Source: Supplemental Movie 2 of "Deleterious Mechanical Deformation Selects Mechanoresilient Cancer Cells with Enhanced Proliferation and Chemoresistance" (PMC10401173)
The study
The authors force suspended human cancer cells through capillary-sized constrictions in microfluidic devices, collect the cells that come through alive, and compare them with the original population in cell and nuclear properties, gene expression, growth and drug response.

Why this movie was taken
It illustrates the microfluidic micropipette assay, used to measure the deformability of single cells. The caption says only "a cancer cell"; the text describes this assay for MCF7 breast cancer cells, original or once-selected, but which of these is filmed is not stated. Single panel, greyscale transmitted-light view, with no fluorescent marker mentioned. The white arrow gives the flow direction, right to left. A label reads "Gap size = 5µm", the width of the constriction. Frame interval, playback speed and pressure are not given for this movie, and there is no scale bar or clock in the frames seen. The movie was identified from its number, the arrow and the channel shape.

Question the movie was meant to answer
How does a single suspended cell behave, in shape and position over time, when flow drives it against a channel narrower than itself?

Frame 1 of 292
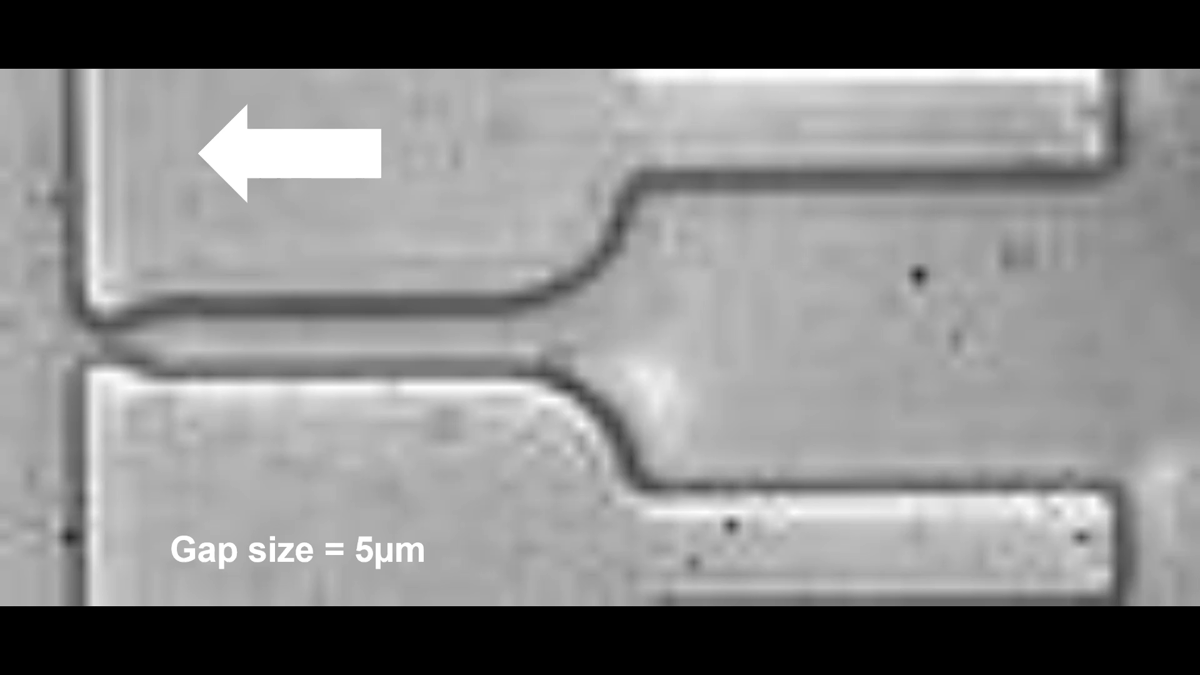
A suspended cancer cell, probably an MCF7 breast cancer cell, is about to have its whole-body mechanics tested by flow, which drives it from a wide chamber through a curved funnel into a 5 µm channel with a still tighter neck at its exit. MCF7 cells in suspension are typically rounded and roughly 15 to 20 µm across, so one can enter only by elongating. The membrane, with its folded reserve, and the contractile actin cortex beneath it resist first; the viscous cytoplasm and keratin network slow the deformation; and the nucleus, usually the largest and stiffest organelle, with lamins and chromatin setting its resistance, probably becomes limiting once it meets the gap. Tumour cells face similar squeezing in capillaries. As in pipette aspiration, how fast and how far the cell creeps inward under pressure reports its deformability, although cell size and wall friction also contribute.

For now the system is unloaded: the channel is empty along its length, and no cell with a clear outline sits in the chamber or plugs the mouth. A faint bright patch beside the funnel wall lacks a cell boundary, so I would not call it a cell. With nothing blocking it, fluid presumably passes freely, giving the baseline before contact.

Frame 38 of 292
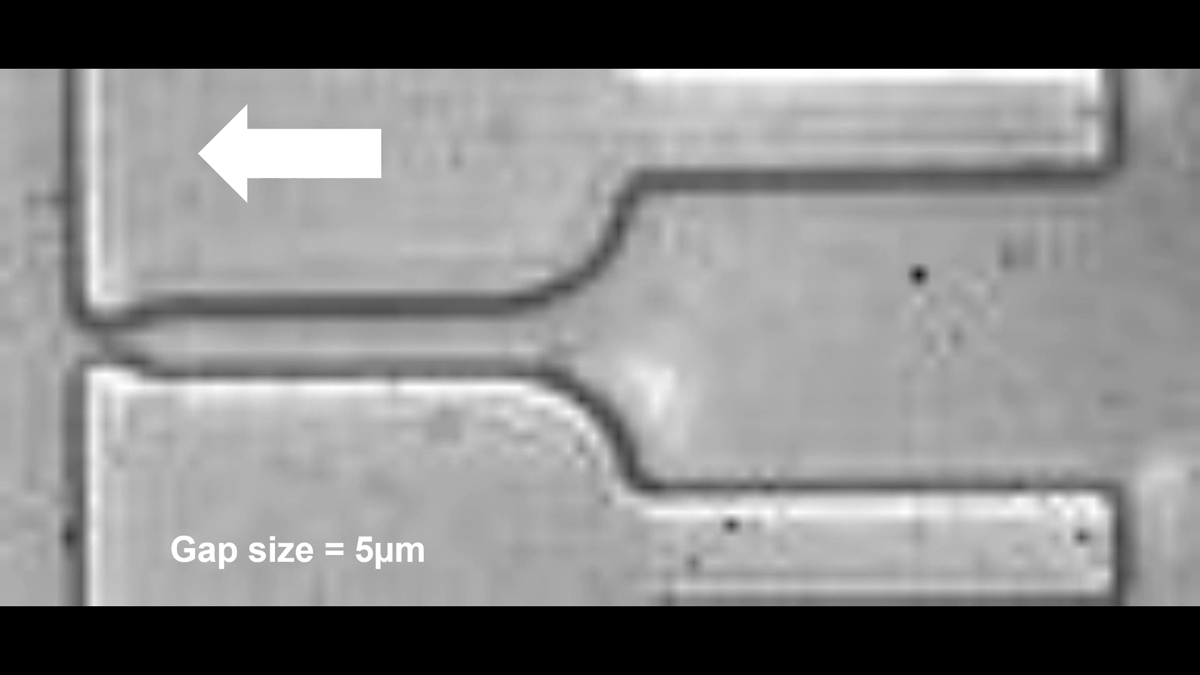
No cell has reached the constriction yet, so nothing is being deformed and the system stays in its unloaded baseline: from frame 1 to frame 38 the funnel and the 5 µm channel remain free of any outlined cell. The bright patch beside the funnel wall holds its place and shows no drift toward the channel, although the funnel should carry any freely suspended cell inward. That supports the earlier reading that it is not a cell about to enter; stuck material or an out-of-focus feature is more likely, though an adherent remnant cannot be excluded. The small specks in the chamber are equally fixed, so they probably sit on the device surfaces and cannot report whether, or how fast, fluid is moving. The wait probably reflects only when a cell happens to arrive, and says nothing about cell stiffness.

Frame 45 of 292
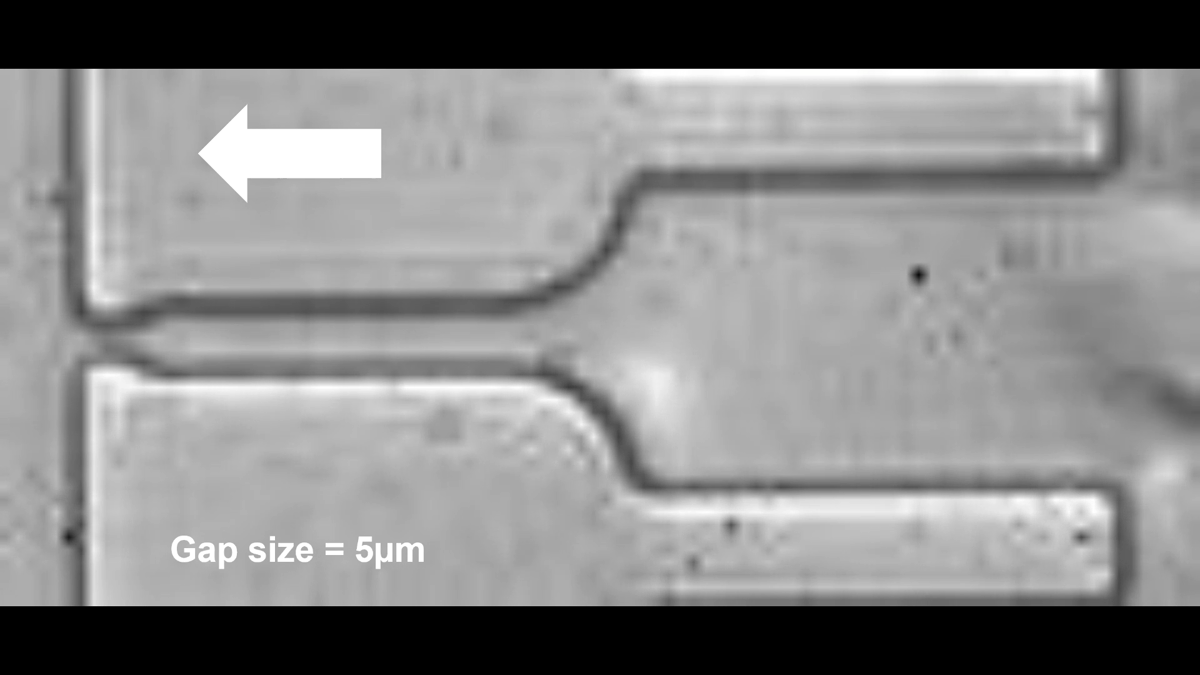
A suspended cell is probably now being carried into the chamber mouth, the first sign that flow is delivering something to the constriction. The chamber stays empty through frame 44; then in frame 45 a large, diffuse shadow with a darker streak appears at the upstream opening. Such an abrupt arrival fits passive transport by the fluid: a detached cell has no substrate to pull on, although without a frame interval its speed cannot be given. Its smeared outline probably reflects motion during the exposure or a position out of focus, so it reveals neither cell size nor deformation; a clump or debris remains possible.

The object has not touched the funnel, and the channel beyond is still empty, so the cortex and nucleus are not yet squeezed by walls. The specks and the bright patch stay put as it arrives, which favours attachment to the device.

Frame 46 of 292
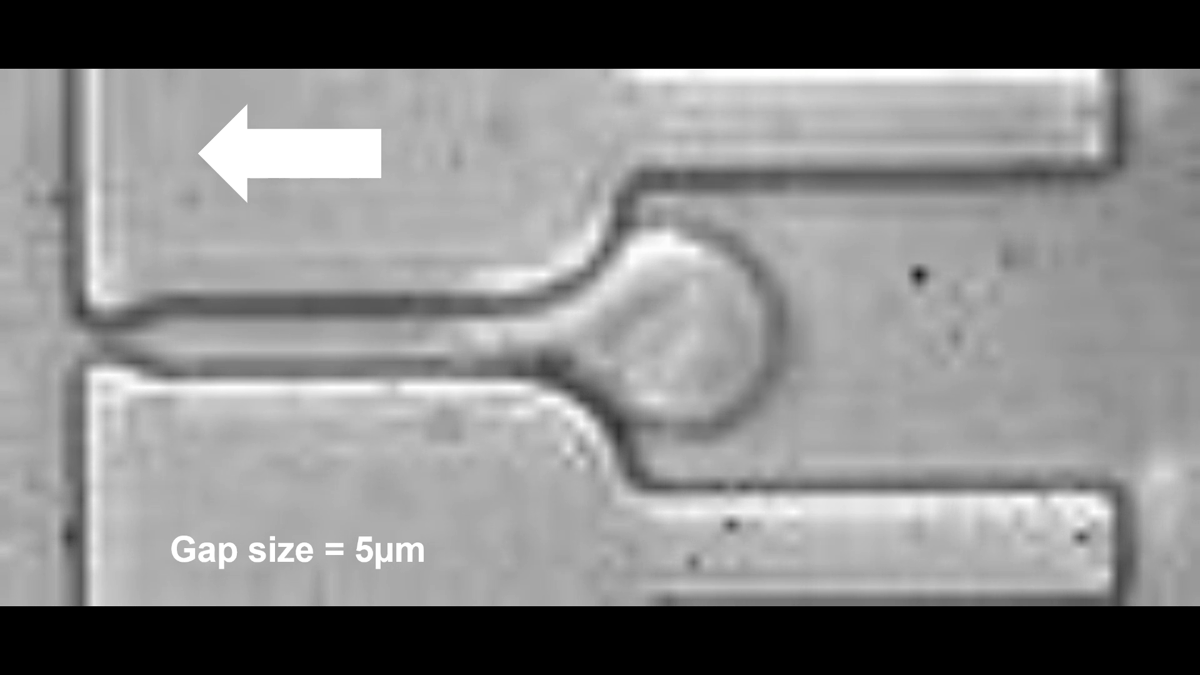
The suspended cell has been swept into the funnel and has plugged it, so the mechanical test has begun. Within one frame interval it crosses the chamber and seats against both curved walls, which supports reading the earlier shadow as this cell arriving. The upstream half stays smoothly round, as cortical tension would keep it, while the downstream half has already tapered to match the funnel and a narrow tongue appears to reach into the channel mouth.

The cell body is about four times as wide as the channel, so most of its volume must still be reshaped. So fast a first deformation probably reflects cortex bending and soft peripheral cytoplasm flowing forward, with membrane folds supplying surface. With the cell acting as a plug, the pressure drop now presumably falls across it and pushes it inward. Faint internal texture does not resolve the nucleus, but the wide rear probably still holds it, outside the channel.

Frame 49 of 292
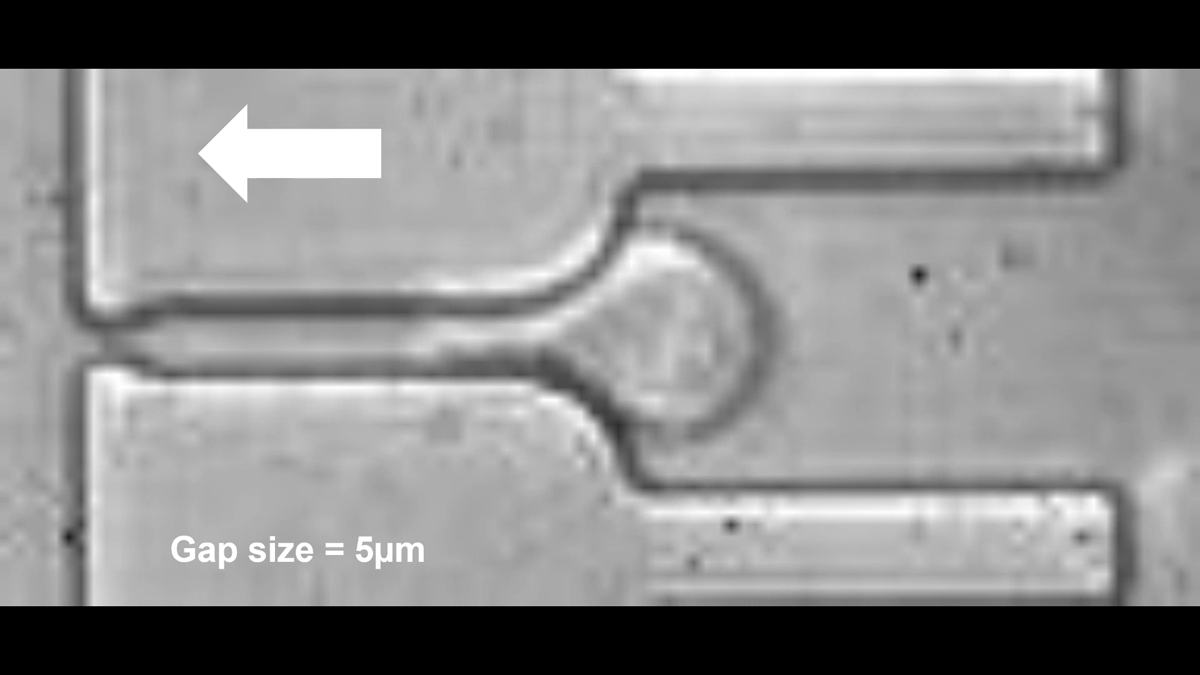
The cell has passed from fast seating to slow creep, as expected when a viscoelastic body is pushed by a roughly steady load. Over three frame intervals its tongue lengthens into the channel by a little under one channel width, with smaller gains at each step. The round rear edge moves forward only slightly, mostly by frame 48. The unequal advance fits volume conservation: a small loss from the wide body fills a comparatively long stretch of narrow channel, so this is mainly deformation rather than the cell sliding in whole.

The slowing probably means that easily displaced cytoplasm and membrane slack have moved first, leaving the cortex, keratin network and possibly the nucleus to resist. Wall friction or a falling driving pressure could also slow entry. Internal texture shifts between frames, but no nuclear boundary can be followed. The rear stays smooth, with no visible bleb or rupture, so the cortex and membrane appear to be holding.

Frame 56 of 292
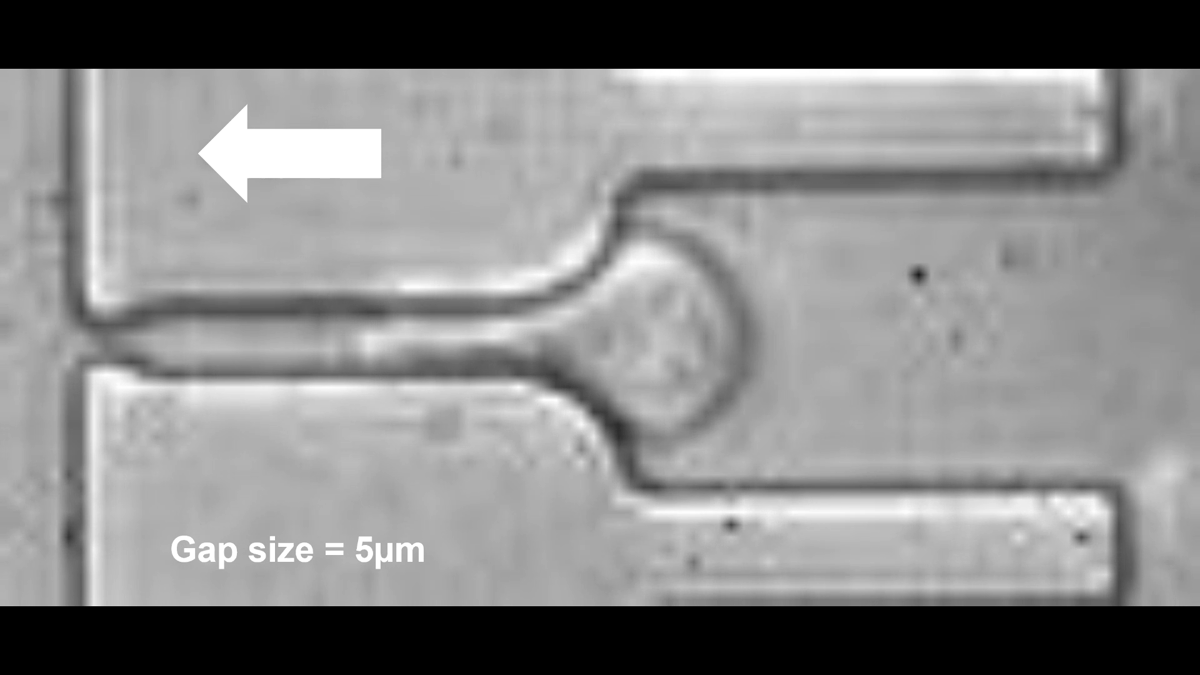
The cell keeps creeping into the channel, still slowing: its tongue advances by about one channel width over seven frame intervals, at roughly half the earlier average rate, with the larger steps near the start. The rear edge follows by less than half that distance, so the cell is still feeding volume from its body into the tongue.

The tongue now extends well beyond one channel half-width. In pipette aspiration of liquid-like cells, passing that point means the load exceeds what cortical tension can balance. Continued entry here therefore suggests that viscous resistance sets the pace, with cytoplasm and keratin filaments probably rearranging as the actin cortex stretches. The decline resembles the power-law creep known in other cells, though growing wall contact, or nuclear engagement at the funnel throat, could also cause it.

The rear remains smoothly rounded without a bleb, suggesting the cortex still holds. Its granular texture changes, but the nucleus cannot be identified.

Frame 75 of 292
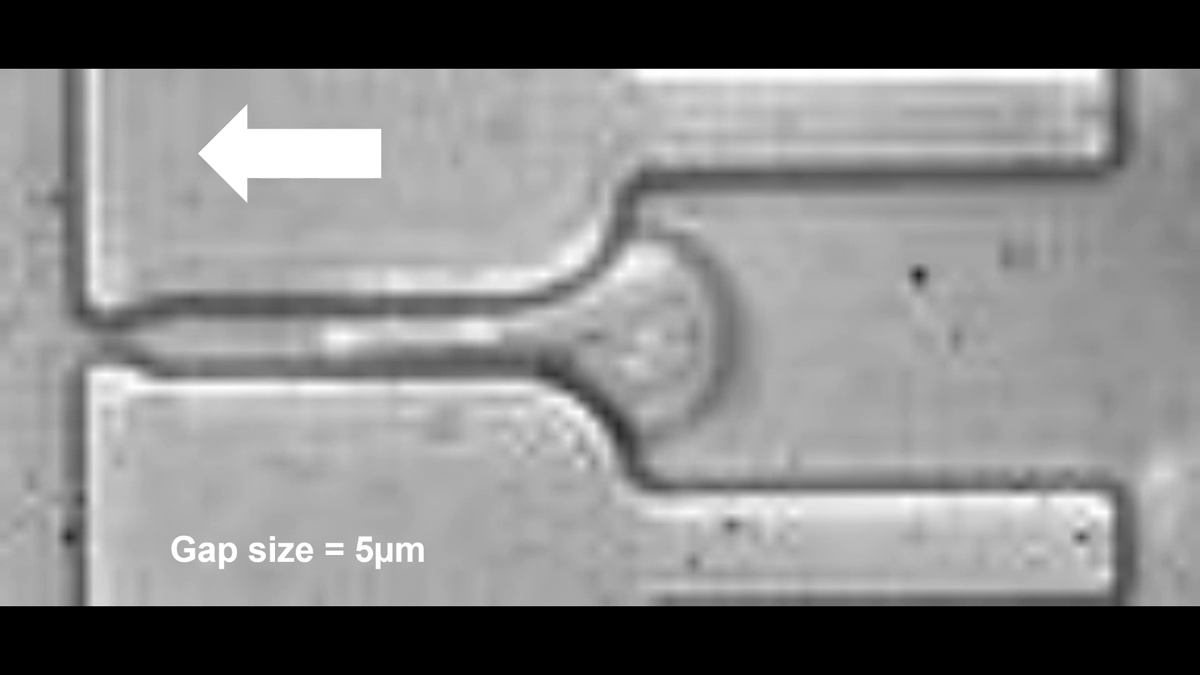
The cell's entry has slowed sharply: its tongue gains about three-quarters of a channel width over 19 frame intervals, roughly a quarter of the preceding average rate, and most of that gain comes before frame 69. The rounded rear edge follows by less than half as much, so the wide body still supplies volume to the tongue.

This is decelerating creep, in which stretched cortex, the keratin network and wall friction probably share the resistance. Inside the cell, the transition between the bright tongue and the greyer body sharpens just inside the channel. It moves downstream by roughly a third of a channel width up to about frame 65, then holds while the tip creeps on. Its early movement suggests a boundary carried by the cell's contents rather than refraction fixed at the narrowing. A stiff nucleus or dense keratin slowing behind softer cytoplasm could produce this pattern, but no nuclear outline confirms it.

The rear stays smooth and bleb-free, so there is no sign of cortex–membrane detachment. A fall in driving pressure remains another explanation for the slowing.

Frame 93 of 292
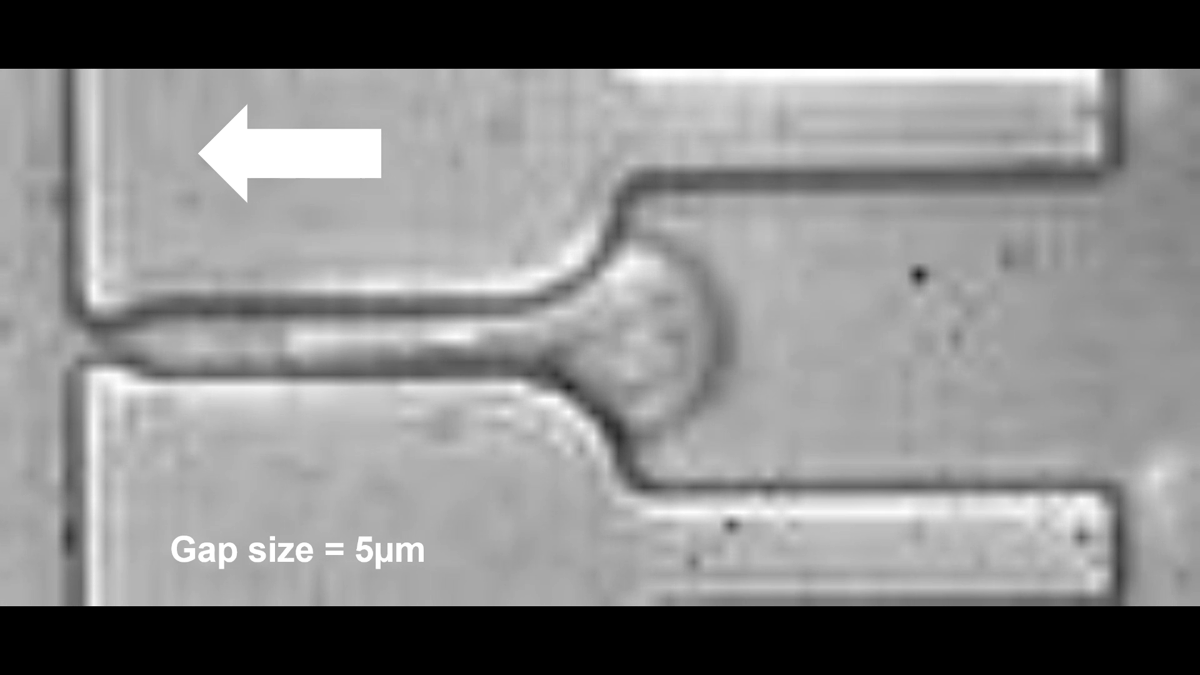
The cell is still creeping in, at about three-quarters of the preceding average rate: its tongue gains a little over half a channel width over 18 frame intervals. Image compression probably exaggerates the stepwise look of the advance, so I would not read the pauses as stick-slip.

Sustained entry suggests that the fast elastic response is largely spent and that slow internal flow now sets the rate, probably as cortical actin crosslinks turn over and keratin filaments slide. The rounded rear follows by only about a quarter to a third as far, so the wide body is still draining into the narrow tongue.

The border between bright tongue and greyer body has resumed its movement downstream, going nearly as far as the tip. This argues further against fixed refraction at the throat and suggests that denser cell contents, conceivably the leading part of the nucleus, are being drawn in, though no nuclear outline shows this. The rear remains smooth and unblebbed.

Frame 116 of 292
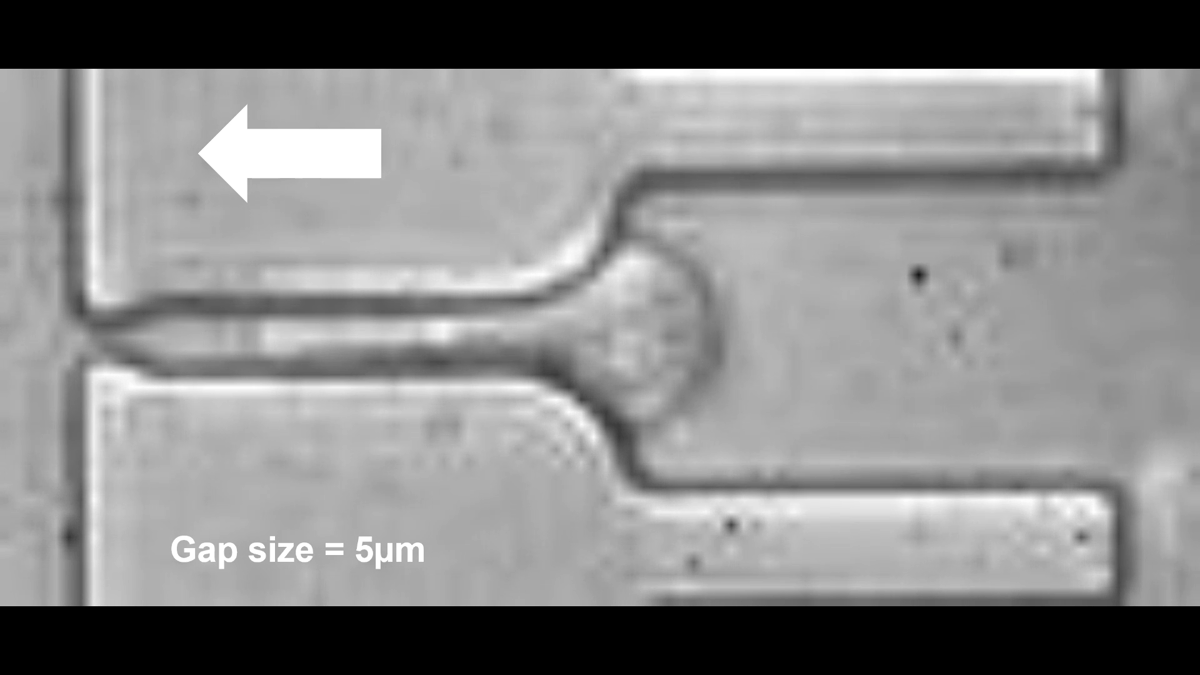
The cell is still being drawn in, but more slowly: its tongue gains a little over half a channel width over 23 frame intervals, roughly three-quarters to four-fifths of the previous average rate. Creep is thus decelerating gently. The rounded rear follows by roughly a third as far, so the wide body still feeds the tongue.

The border between bright tongue and greyer body moves downstream by about as much as the tip. The leading cytoplasm therefore appears to slide forward almost as a plug, with denser contents following, possibly including the nucleus, though still without a visible outline. Models of other cells drawn into pipettes make the same assumption: material deforms at the mouth, then moves on as a solid body [PMC10225623].

With the leading segment hardly stretching, the resistance probably lies mainly at the funnel throat, where incoming cortex, keratin network and perhaps nucleus must narrow, plus growing wall friction along the tongue. The cell stays smooth and unblebbed, and has not reached the exit neck.

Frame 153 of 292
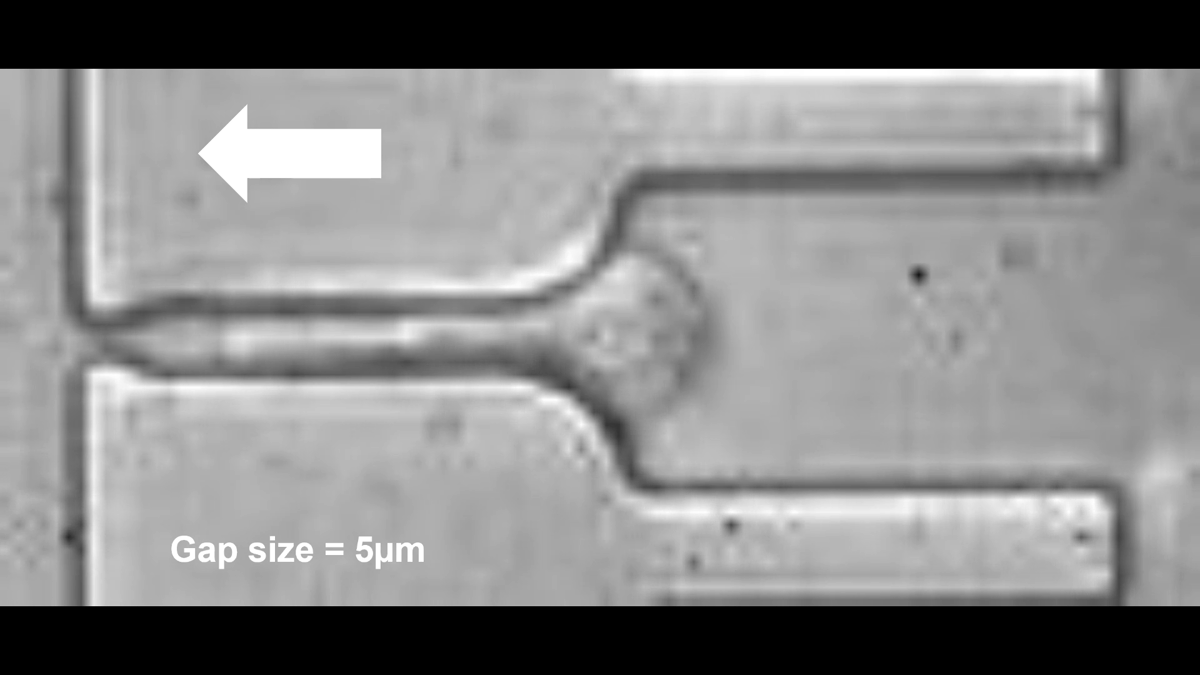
The cell keeps feeding its body into the channel at a little under the preceding rate: its tongue gains about 0.7 of a channel width over 37 frame intervals. Deceleration is mild, as expected when slow internal flow rather than elastic stretch sets the pace. Power-law creep would also flatten like this, so one such interval cannot separate the two.

The rounded rear follows by roughly 45% as far, mostly before about frame 142, and its contacts with the funnel walls move inward as the body narrows. The cell is thus transferring volume forward while the rear cortex stays under enough tension to remain round and unblebbed.

The border behind the bright segment advances by at least half a channel width, but nearly all of this comes before about frame 142; afterwards it and the rear almost pause while the tip still creeps. The leading cytoplasm thus slides nearly as a plug at first, then the tip begins to draw ahead of slower contents. The main reshaping probably continues at the throat. The nucleus remains unresolved within the granular body, so its part in the resistance is still unknown. The tip has not reached the exit neck.

